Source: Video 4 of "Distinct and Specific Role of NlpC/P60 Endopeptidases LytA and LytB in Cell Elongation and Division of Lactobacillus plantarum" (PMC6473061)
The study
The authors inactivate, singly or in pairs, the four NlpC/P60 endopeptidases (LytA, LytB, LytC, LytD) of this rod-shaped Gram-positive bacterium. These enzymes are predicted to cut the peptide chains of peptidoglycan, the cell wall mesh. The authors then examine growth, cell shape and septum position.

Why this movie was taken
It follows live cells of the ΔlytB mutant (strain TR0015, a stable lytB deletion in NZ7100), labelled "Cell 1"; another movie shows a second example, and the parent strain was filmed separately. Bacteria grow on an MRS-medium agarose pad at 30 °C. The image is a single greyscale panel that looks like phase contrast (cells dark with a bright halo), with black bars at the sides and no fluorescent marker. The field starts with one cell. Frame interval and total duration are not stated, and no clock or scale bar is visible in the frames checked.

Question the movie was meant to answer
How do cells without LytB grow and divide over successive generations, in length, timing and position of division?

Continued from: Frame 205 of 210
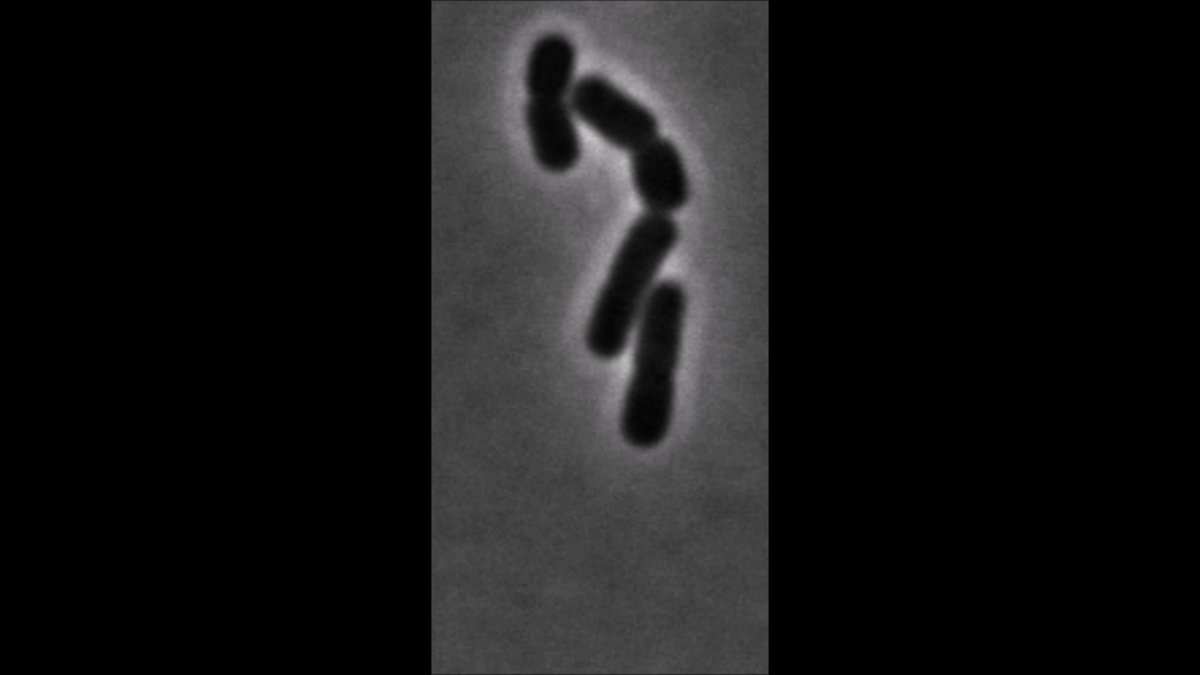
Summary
A rod elongates by adding wall along its cylinder, builds a septum, then cuts that septum to free the daughters. The frame interval is not given, so times are frame numbers, and each image is held for seven or eight frames. Without LytB, the founder lengthened about 30% at nearly constant width by frame 54, while a midcell waist formed. That waist became a cleft by frame 84. Both daughters constricted near midcell, the slightly longer one first, giving a four-cell chain by frame 129. Young junctions then opened through abrupt swings or slips, one by frame 144 and the other by frame 181, probably as remaining hydrolases cut the septal wall and growth stress moved the cells. The oldest junction stayed in contact. By frame 205 three of the four cells were constricting again, all within about 6% of cell length from their middle. Summed cell length rose roughly 3.3-fold, and the bodies stayed dark and intact, with no visible lysis.

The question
The movie answers partly. Cells without LytB elongate at steady width (frames 1–54) and divide over three rounds. Septa stay near midcell: about 53:47 in the first round, 46:54 to 47:53 in the second and up to 56:44 in the third (frame 205). The separately filmed parent strain divides at 53:47 to 55:45, so this lineage gives no clear sign of misplaced septa. Another mutant example does: a cell there cuts off a short, nearly round compartment at one pole. Sisters drift out of step from the second round. Separation looks delayed. The parent's first daughters slid past each other before their own constrictions were clear, whereas here the first pair stayed pole to pole through a second and into a third round. The mutant founder was also longer for its width when its waist reached four fifths of shoulder width, about 5.8 widths against 4.2 in the parent. With one lineage per movie and no time scale, growth rate and the effect of losing LytB cannot be established; an earlier study saw no altered morphology in the single LytB mutant (PMC3533731).

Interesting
First, the oldest junction outlasted both younger ones (frames 144–205). Septum splitting may depend on local hydrolase supply, such as Acm2, or on mechanical stress rather than age, though agarose could simply hold separated cells together. Confidence is moderate. Membrane dye, fluorescent D-amino acids and microfluidic flow could distinguish attachment from contact.

Second, in all three third-round divisions the shorter compartment lies at the older pole (frame 205). In the parent's two second-round divisions it lies at the newer pole, and in the mutant's second round there is no consistent side. Wall growth or septum positioning may differ between old and new poles. Confidence is low, with so few cells. Tracking FtsZ and pole age in many mutant and parent cells would test it.

Third, the founder constricted slowly and at unusual length, but its descendants did not. It was nearly six widths long at frame 54, whereas second- and third-round cells had comparable waists at about 3.5 to 4.5 widths, close to the parent, with no clear further drop between those rounds. The founder may have carried over a division delay from its previous culture, or already have been septate. The contrast is clear, its cause is not. Membrane-stained time-lapse of many founders with fresh medium supplied would test this.

